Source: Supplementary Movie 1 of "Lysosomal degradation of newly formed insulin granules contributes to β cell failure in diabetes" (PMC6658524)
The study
The authors expose β cell lines and islets to metabolic stress, and also use diabetic mice, to examine what happens to insulin secretory granules and how they relate to lysosomes.

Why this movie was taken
It is the live-imaging part of an experiment in which cells are filmed and then fixed for electron microscopy. The cells are INS1 PGCD, a rat insulinoma β cell line gene-edited so that both markers are made from their own genes: Phogrin-GFP (green) marks secretory granules and CD63-DsRed (red) marks late endosomes/lysosomes; yellow is where the two signals overlap. Cells were pre-treated for 24 h with high glucose and palmitate (33.3 mM and 0.4 mM in the paper's standard medium). Spinning-disk confocal microscopy. Left: wider view, scale bar 2 µm; right: the boxed area enlarged, scale bar 0.5 µm. The printed clock runs from 0.0 to 5.5 s over 12 frames, about 0.5 s apart. No untreated control is shown.

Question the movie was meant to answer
How do granules and lysosomes move and behave relative to each other over a few seconds in treated cells?

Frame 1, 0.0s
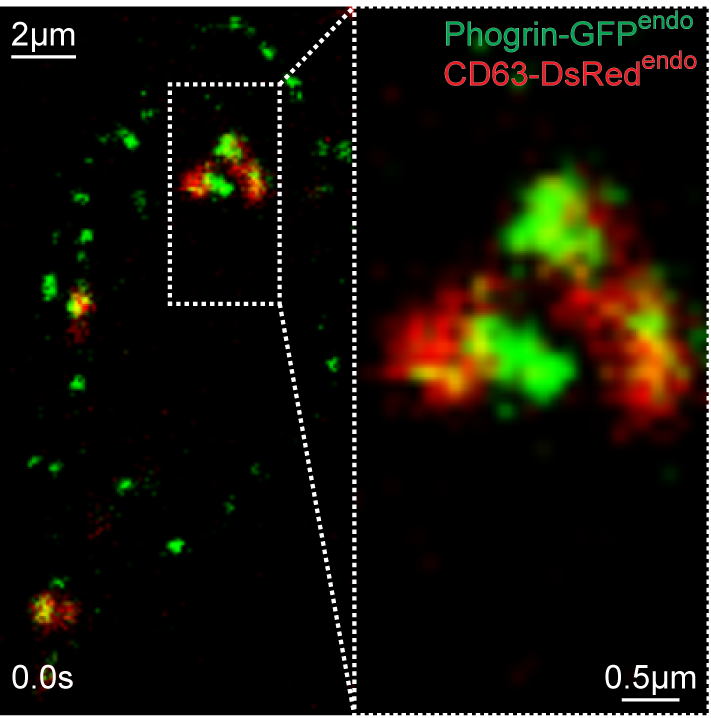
A β cell packs insulin into dense-core granules, about 0.24 µm across in INS-1E cells (PMC9768635), holds them in reserve along microtubules and cortical actin, and releases a small fraction when glucose rises. Old or surplus granules go to lysosomes, by autophagy or direct fusion (crinophagy); under glucolipotoxic stress, newly made granules are also reported to be diverted there (PMC13398080). Phogrin is a transmembrane protein of the granule, and CD63 is a tetraspanin of late endosome and lysosome membranes, so the two labels follow the two partners of that degradative route. The movie asks how they behave over seconds under a day of high glucose and palmitate.

At the start, many granules lie singly or in small groups along an arc, probably near the cell edge, without CD63. The lysosomes are few and large, and most have phogrin on or against them. In the enlarged area, CD63-rich compartments flank two phogrin bodies about 0.7–1 µm long, too big for one granule and so probably clustered granules or phogrin gathered on a larger organelle. The signals partly overlap where these bodies meet CD63, but one lysosome also carries phogrin through its own interior, along about 0.7 µm, without a separate phogrin body beside it. At this resolution that fits tight apposition, fusion, or phogrin already delivered to lysosomal membrane, including by endocytosis after secretion. A single frame cannot separate these, nor, without an untreated control, attribute them to the treatment.

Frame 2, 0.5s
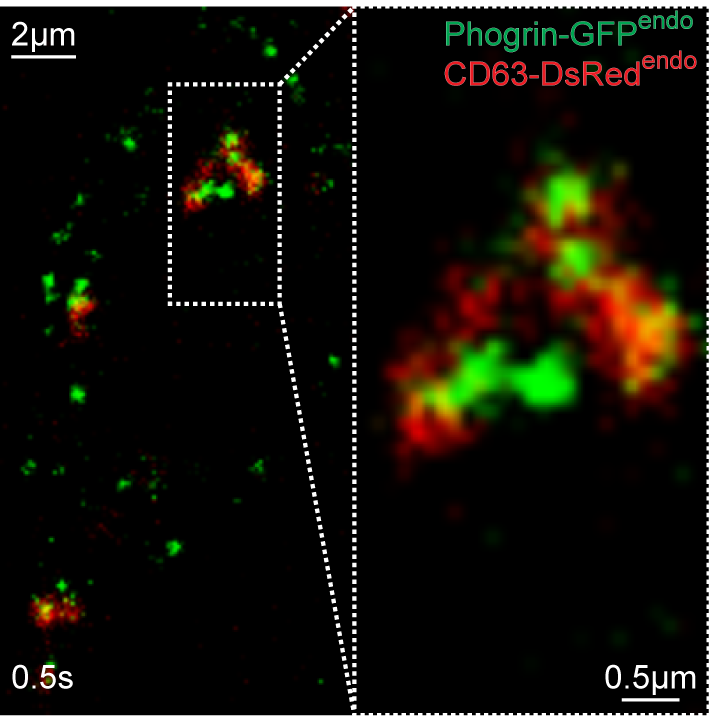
The phogrin bodies rearrange within half a second while staying against the lysosomes, so this looks like a mobile cluster held together rather than a chance crossing. The body at the top of the cluster now appears as two spots, each about 0.4 µm across, with CD63 signal between and beside them. The lower body shows two lobes joined by a narrow bridge, one against CD63 and the other largely free of it. Spots of this size favour the earlier reading of clustered granules, though a phogrin-bearing organelle changing shape or turning through the focal plane could look similar.

The lysosome beside the lower body changes most: its main CD63 mass now lies about 0.5 µm from where it was, drawn away from the middle of the cluster, and leaves a fainter extension behind. Its CD63 area in this plane drops by about a quarter, so it may be stretching, dividing or tilting out of focus; motor-driven tugging or constrained jostling could drive this. Most solitary granules that can be matched between frames shift only about 0.1 µm, as expected if they are tethered or caged by cytoskeleton. Overlap persists at the contacts without clearly spreading, so nothing yet shows fusion or transfer.

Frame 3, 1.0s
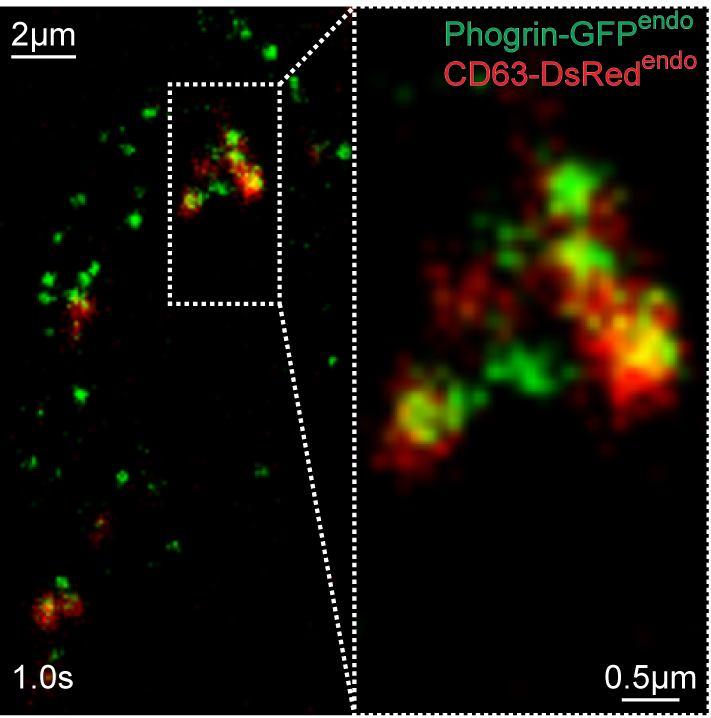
The lower phogrin body comes apart at its bridge, and its two halves behave differently. The half touching CD63 is now largely within the lysosome's outline, as a rounded, mottled body about 0.6 µm across in which the two signals mix. If this is the same material, it moved roughly 0.4 µm in half a second, a speed motors can reach: directed granule runs in INS-1 cells average about 1.2 µm/s (PMC4195697). The lysosome itself keeps shrinking in this plane as its fainter extension detaches, so it is reshaping or leaving focus while the contact changes. The free half stays nearby but is dimmer and more ragged, probably because part of it left the focal plane.

Overlap also strengthens in the larger lysosome on the opposite flank, which already carried phogrin inside its outline at the start. A fused granule could spread phogrin through lysosomal membrane this quickly, but a granule sliding over or under the lysosome would look the same in a confocal slice. Fusion is therefore possible, not shown.

Elsewhere, several solitary granules brighten or appear without CD63, most likely by moving into focus.

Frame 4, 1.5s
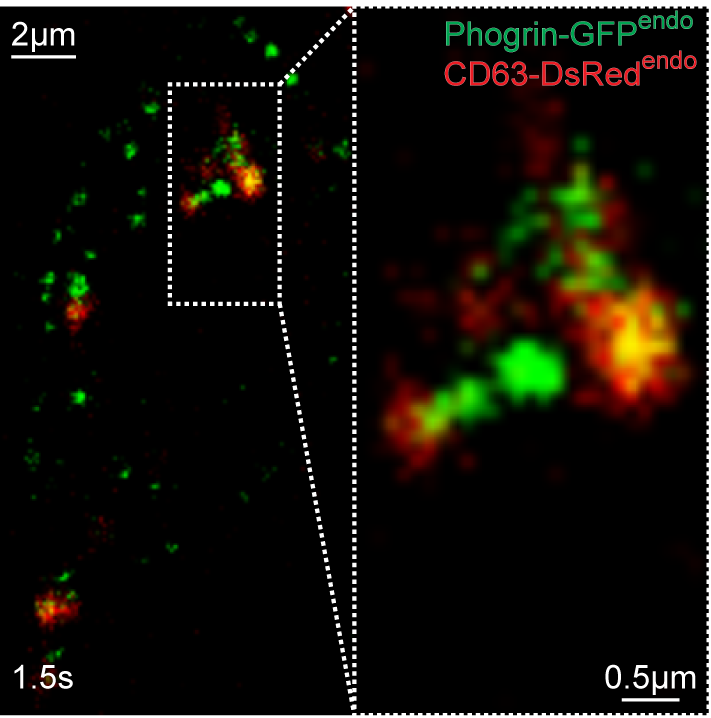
Phogrin contacts with lysosomes look reversible on this timescale. The body that seemed to be entering the smaller lysosome is now a tapering chain: its tip still overlaps CD63, while a spot about 0.3 µm across lies outside, pointing back toward the free half. This weakens my earlier reading of a clean split with one half absorbed. A granule chain pivoting or sliding over the lysosome fits better, though phogrin-bearing membrane being stretched between them is possible.

The free half returns as a bright, compact body about 0.6 µm across without CD63. Regained focus probably explains this, but another granule may have joined it. It now sits between the two lysosomes without merging with either.

In the larger lysosome, overlap persists and shifts toward the middle, so phogrin there may already belong to the lysosome. The upper phogrin spots fragment and dim, most likely by leaving focus; nothing shows that their contents entered the lysosome.

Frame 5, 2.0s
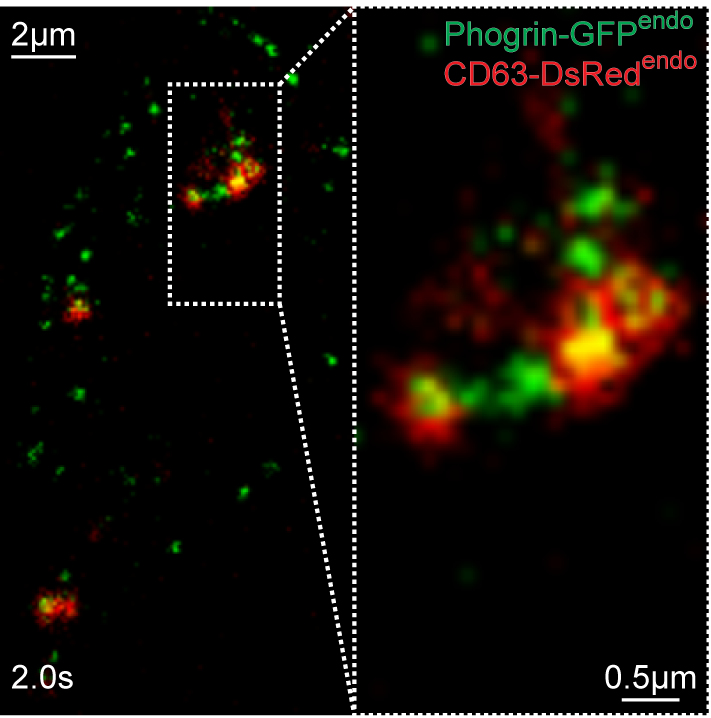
The larger lysosome closes the gap to the free phogrin body, so the phogrin chain now bridges both lysosomes. The body stays almost in place while the lysosome's phogrin-rich core shifts about 0.4 µm toward it, which suggests that lysosomes also move to make these contacts. That lysosome now shows two regions: the bright core beside the body, and a mottled lobe farther away with phogrin patches among CD63. These may be two lysosomes that overlapped before, or one organelle changing shape. Phogrin keeping pace with CD63 supports the idea that some of it already belongs to the lysosome.

The body becomes dimmer and more irregular as contact forms, with only a thin overlapping border. Transfer could do this, but so could a shift in focus. At the smaller lysosome, phogrin is again a compact spot surrounded by CD63, so that association comes and goes in shape but persists. The upper phogrin returns as discrete spots about 0.3–0.4 µm across, supporting focus loss rather than breakdown earlier.

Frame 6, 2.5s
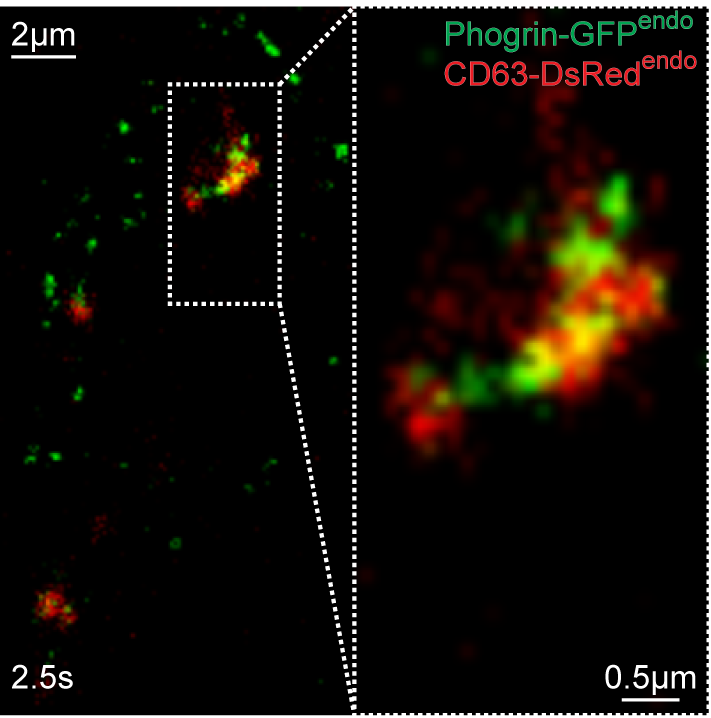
The larger lysosome's contact with the phogrin body now becomes extensive overlap. The body barely moves, yet CD63 covers about two-thirds of it, leaving phogrin alone mainly along the outer edge and in the dimmer stretch toward the smaller lysosome. The lysosome has probably extended over or around the body. Fusion would also mix the two membrane proteins this way, but so would one organelle sliding above the other.

At the lysosome's opposite end, one upper phogrin spot broadens to about 0.6 µm and gains CD63, while its neighbour stays separate. A single lysosome, or a tight group of them, thus engages several phogrin bodies at once.

The smaller lysosome's compact phogrin spot fades to small remnants, which fits an attached or overlying granule better than phogrin built into its membrane, although focus could contribute. Overlap also drops in a distant lysosome near the arc's lower end, but both markers dim there together, and phogrin has been fading across the wider view since the start. Individual granules drop out while a few stay bright, so drift of the focal plane is probably part of this, perhaps with bleaching. The distant lysosome's loss therefore cannot be read as a granule letting go.

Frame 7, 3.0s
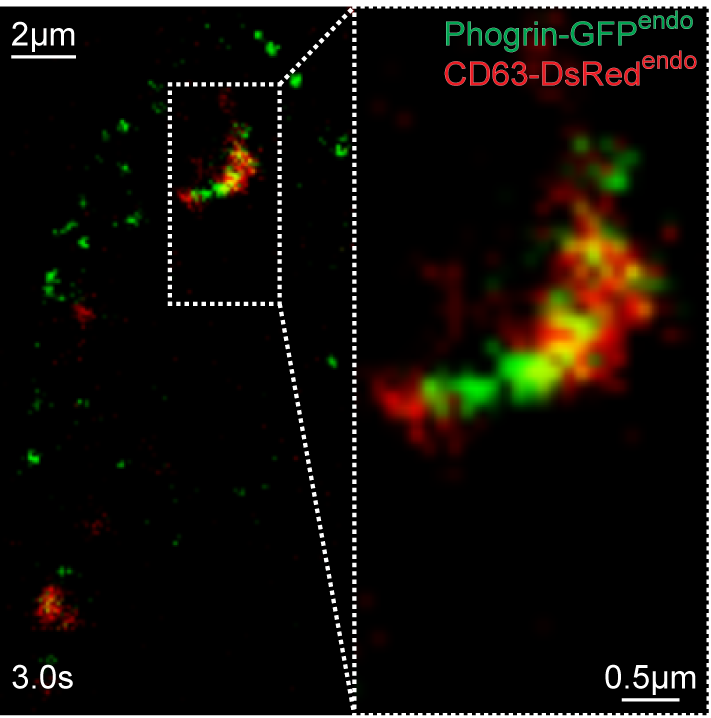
The phogrin chain between the two lysosomes holds together as the lysosomes shift, so tethering or a shared cytoskeletal track probably keeps these organelles linked. The dim stretch is again a bright spot about 0.4 µm across, flanked by the larger body and by a weaker spot overlapping the smaller lysosome, whose CD63 now lies 0.1–0.2 µm farther outward. This beaded form fits several granules in a row better than one stretched membrane.

CD63 withdraws from part of the body it covered half a second ago, from about two-thirds of its phogrin area to just under half, and phogrin stands out there again. That makes my earlier suggestion of fusion at this contact somewhat less likely; some of the overlap was probably one organelle lying across another. The larger lysosome's core keeps its phogrin, as expected if that portion is already incorporated. This mixed core has moved about 0.7 µm toward the chain since 1.0 s.

At the upper end, the phogrin body becomes dimmer and mottled among CD63. Membrane mixing or focus loss could explain this. A separate lysosome beside the arc shows almost no phogrin overlap now, but its CD63 has also fallen to about a quarter of its starting level. It is probably leaving the focal plane, so this does not show that its granules detached.

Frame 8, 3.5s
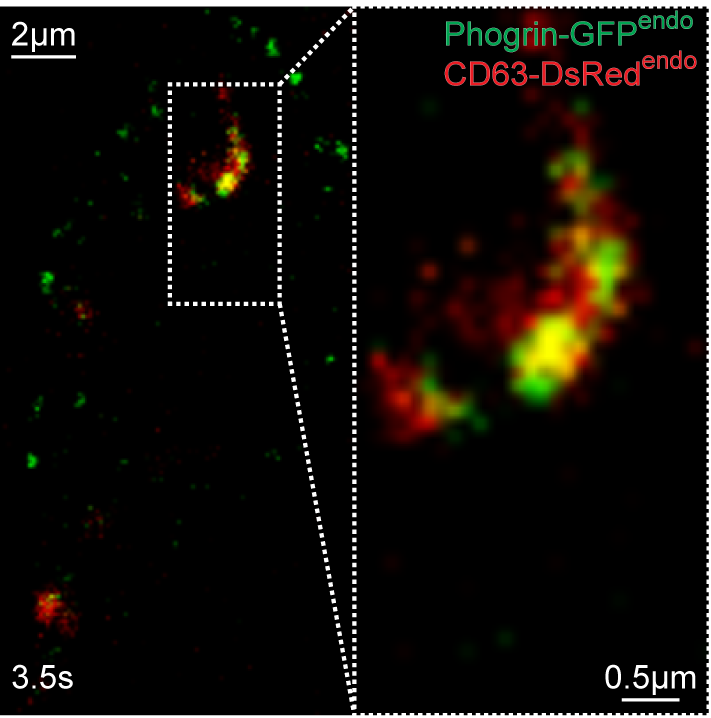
The middle of the phogrin chain drops from view while the larger lysosome packs closely against its end of the chain. The middle spot disappears, leaving a gap of about 0.3 µm, and only a small phogrin patch stays on the smaller lysosome. The spot may have joined the larger body, moved away or left focus. Solitary granules across the cell dim by about a quarter in the same half second, so a focus change is a likely contributor and a true break in the chain is not shown.

The larger lysosome's phogrin-rich core shifts 0.1–0.2 µm onto the neighbouring body, continuing its steady approach, and together they form a compact mass about 0.7–0.8 µm across. Both markers are strong through most of it, with phogrin alone mainly along the outer rim. Close packing or fusion would both fit; CD63 partly withdrew from this contact only half a second ago, so this overlap must persist to favour fusion.

Farther along the lysosome, phogrin now concentrates in an elongated patch about 0.6 µm long on its flank. A granule passing over it or a phogrin-rich membrane domain could produce that.

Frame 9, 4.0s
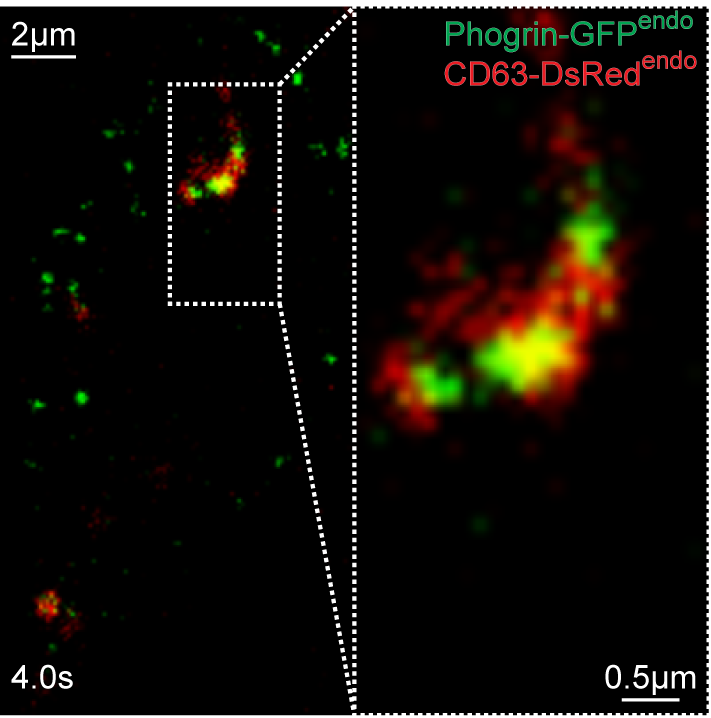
The larger lysosome's mixed core has now moved into the phogrin body's place, and the two can no longer be told apart. The core has carried both markers since the first frame; what is new is that CD63 covers about nine-tenths of the phogrin here. Total phogrin in this area has hardly changed since 2.0 s, while the part outside CD63 has fallen from about a third to a few percent, so the body was probably covered or joined rather than lost. The two markers shift together by about 0.2 µm toward the smaller lysosome, as a linked unit. Firm docking, fusion or a shared push could all do this. The mass lengthens to about 0.9 µm, with phogrin alone at its leading end.

At the smaller lysosome, phogrin is again a bright, curved body about 0.4–0.5 µm across, and the gap to the mass narrows to roughly 0.1 µm with faint phogrin inside. The gap in the chain was therefore probably a brief rearrangement or focus loss. Wispy CD63 also strengthens between the two lysosomes, perhaps as membrane extensions or small endosomes.

The flank patch gives way to a compact phogrin spot about 0.3 µm farther up the lysosome; if it is the same material, a passing granule fits better than a fixed membrane domain.

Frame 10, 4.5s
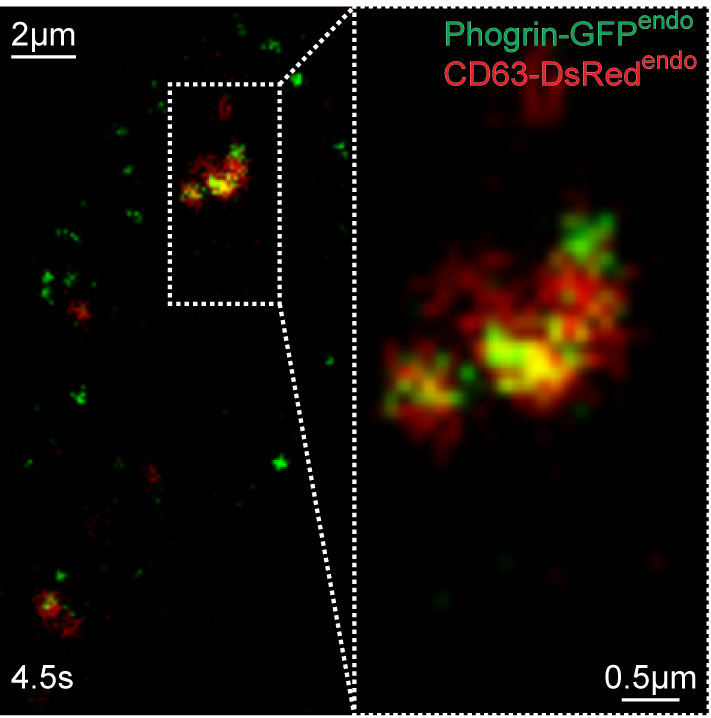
The larger lysosome's mixed mass stays nearly in place and CD63 now reaches almost all of it, so the added overlap has lasted through a third frame, about 1 s. Phogrin still dominates the end facing the smaller lysosome, and both markers are strong behind it. This favours stable docking or fusion over a passing overlap. Because the lysosome's own phogrin-rich core is part of the mass, the overlap cannot be assigned to newly joined granule material alone, and the uneven mixing fits a docked granule at least as well as a fused one.

At the smaller lysosome, the curved phogrin body gives way to dimmer, mottled phogrin interspersed with CD63 over about 0.6 µm. Membrane mixing could do this, but similar changes here have reversed, so a granule tilting or sliding over the lysosome is just as likely. A faint phogrin spot still lies in the gap between the two organelles.

The upper phogrin spot holds its place at the larger lysosome's tip, mostly without CD63, so it is probably a docked granule. The CD63 wisps beyond it disappear, perhaps by retraction or focus loss, while a separate elongated CD63 compartment remains farther out.

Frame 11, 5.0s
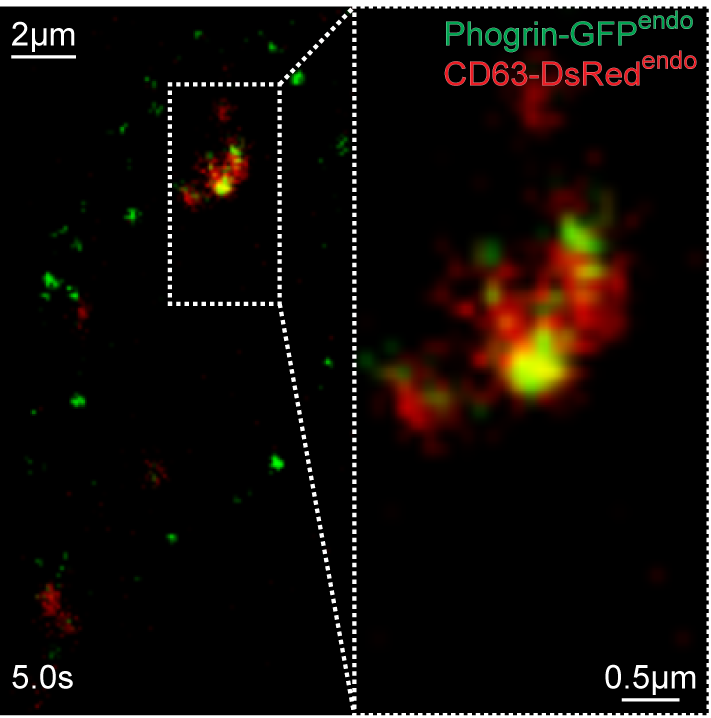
The mixed compartment of the larger lysosome becomes smaller and rounder, and its overlap with CD63 lasts into a fourth frame since the core and body merged in view, about 1.5 s. The elongated mass becomes a rounded body about 0.5–0.6 µm across with a short projection into the lysosome. Its phogrin-dominated end is gone, so both markers are now strong across nearly all of it. About a quarter of the phogrin here disappears in the same half second while solitary granules elsewhere do not dim, so some material probably moved or tilted out of the plane instead of all being drawn inward. Fusion or engulfment could leave this form, as could a docked granule rolling over the lysosome. The neighbouring CD63-rich lobes carry only scattered phogrin, so if fusion occurred, phogrin has not spread evenly through the whole complex; a separate small hybrid compartment is possible.

The smaller lysosome keeps much of its CD63 but loses most of its phogrin, as does the distant lysosome near the arc's lower end. This weakens the membrane-mixing reading there and favours reversible contact or focus change. The upper phogrin spot narrows but stays at the larger lysosome's tip, consistent with docking.

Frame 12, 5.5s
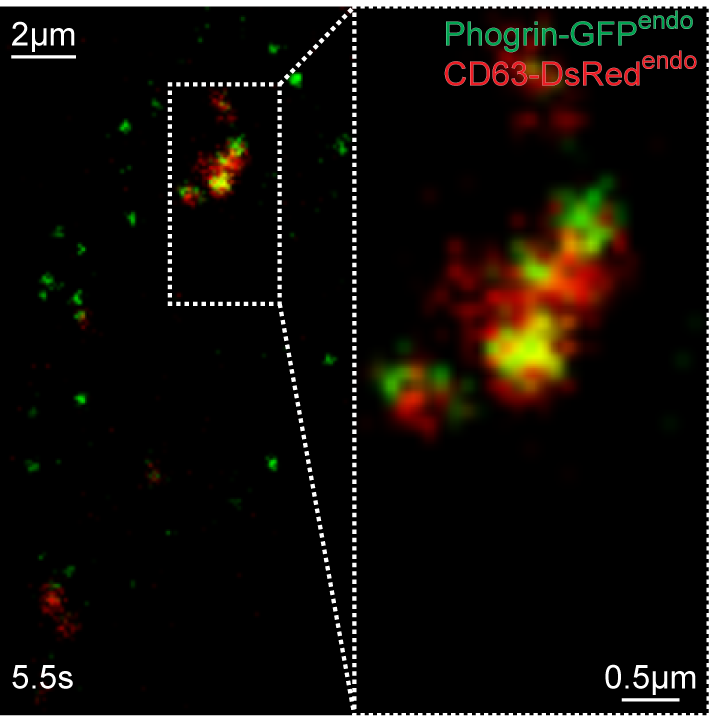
The larger lysosome keeps its mixed compartment, and CD63 now also borders its outer side, where phogrin dominated earlier. The compartment shifts inward by 0.1–0.2 µm and loosens to about 0.7 µm across, so the compact body at 5.0 s was a passing shape. Phogrin almost surrounded by CD63 fits a granule engulfed by or fused with the lysosome, but a granule lying against it within a crowded cluster remains possible. A small phogrin spot, about 0.3–0.4 µm across, also appears along the lysosome between the core and the tip.

The smaller lysosome regains a phogrin cap largely beside its CD63, so the loss at 5.0 s was at least partly temporary. At the larger lysosome's tip, the phogrin body broadens to about 0.6 µm and overlaps CD63 only at its base, as expected for docking.

Over 5.5 s, the smaller lysosome's contacts change repeatedly, whereas the larger lysosome holds a mixed core in every frame and adds the neighbouring body to it for about the last 2 s. Electron microscopy of the same site could test whether membranes have merged; the movie alone cannot show fusion, degradation or an effect of treatment.

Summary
Β cells store insulin in granules and can send surplus, damaged or, under stress, newly made ones to lysosomes (PMC13398080). Phogrin marks granule membrane and CD63 late endosome/lysosome membrane, so overlap shows where the two meet. In this cell, exposed to high glucose and palmitate for a day, many solitary granules stay near the probable cell edge without CD63, mostly shifting only about 0.1 µm per half second, while phogrin bodies cluster against a few lysosomes.

In the enlarged cluster, contacts re-form every half second. At 0.0 s, lysosomes flank two phogrin bodies, and the larger lysosome already carries phogrin inside its outline; this mixed core is present in every frame. The smaller lysosome shrinks in the plane over the first 1.5 s, and the phogrin body beside it becomes a beaded chain. Between 1.0 and 4.0 s the larger lysosome's core moves about 1 µm toward the chain. It overlaps a phogrin body at 2.5 s, partly withdraws at 3.0 s, and from 3.5 s to the end core and body form one mixed compartment. The smaller lysosome gains and loses phogrin repeatedly. Phogrin and CD63 dim across the wider view, probably through focus drift and perhaps bleaching, so losses at the two other lysosomes say little about release.

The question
The movie answers partly. Granule and lysosome markers stay close but rearrange within half a second, and lysosomes move as well as granules. Reversible association shows best at the smaller lysosome (1.0–1.5 s and 4.0–5.5 s) and in the advance and partial withdrawal at 2.5–3.0 s. Sustained association shows in the larger lysosome's core throughout, and in its union with the neighbouring body at 3.5–5.5 s. From 2.0 to 4.0 s, phogrin outside CD63 there falls from about a third to a few percent while total phogrin holds steady, so the body was probably covered or joined, not lost. That fits fusion or engulfment, but also docking or overlying organelles: confocal resolution cannot separate these, and movement between channel exposures, if sequential, could distort overlap. Phogrin also stays on lysosomal membrane while granule contents enter in other endocrine cells (PMC12425082), so it does not report content delivery. The movie does not show degradation, and without an untreated control it cannot show what the treatment changed.

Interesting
Phogrin forms a beaded chain between two lysosomes (1.5 and 3.0 s). Granules may share a microtubule or tethers, so lysosomes could compete for them. The chain is clear, its cause a guess; imaging labelled microtubules, with and without nocodazole, would test it.

Phogrin stays concentrated in one core while adjoining CD63-rich lobes carry less, most clearly at 5.0–5.5 s. This could mean incomplete fusion, a separate hybrid organelle or several packed lysosomes. I am moderately sure of the unevenness, unsure of its basis. Correlative electron microscopy would resolve the membranes, and photobleaching phogrin would show whether they are continuous.

Many solitary granules keep away from lysosomes while a few bodies stay in contact (0.0–5.5 s). Lysosomes may select granules by age, new or old, or by damage, or simply meet those nearby. The pattern is visible in one optical plane; selection is speculative. Pulse-labelling granules by age and tracking them in three dimensions, with and without treatment, would test it.

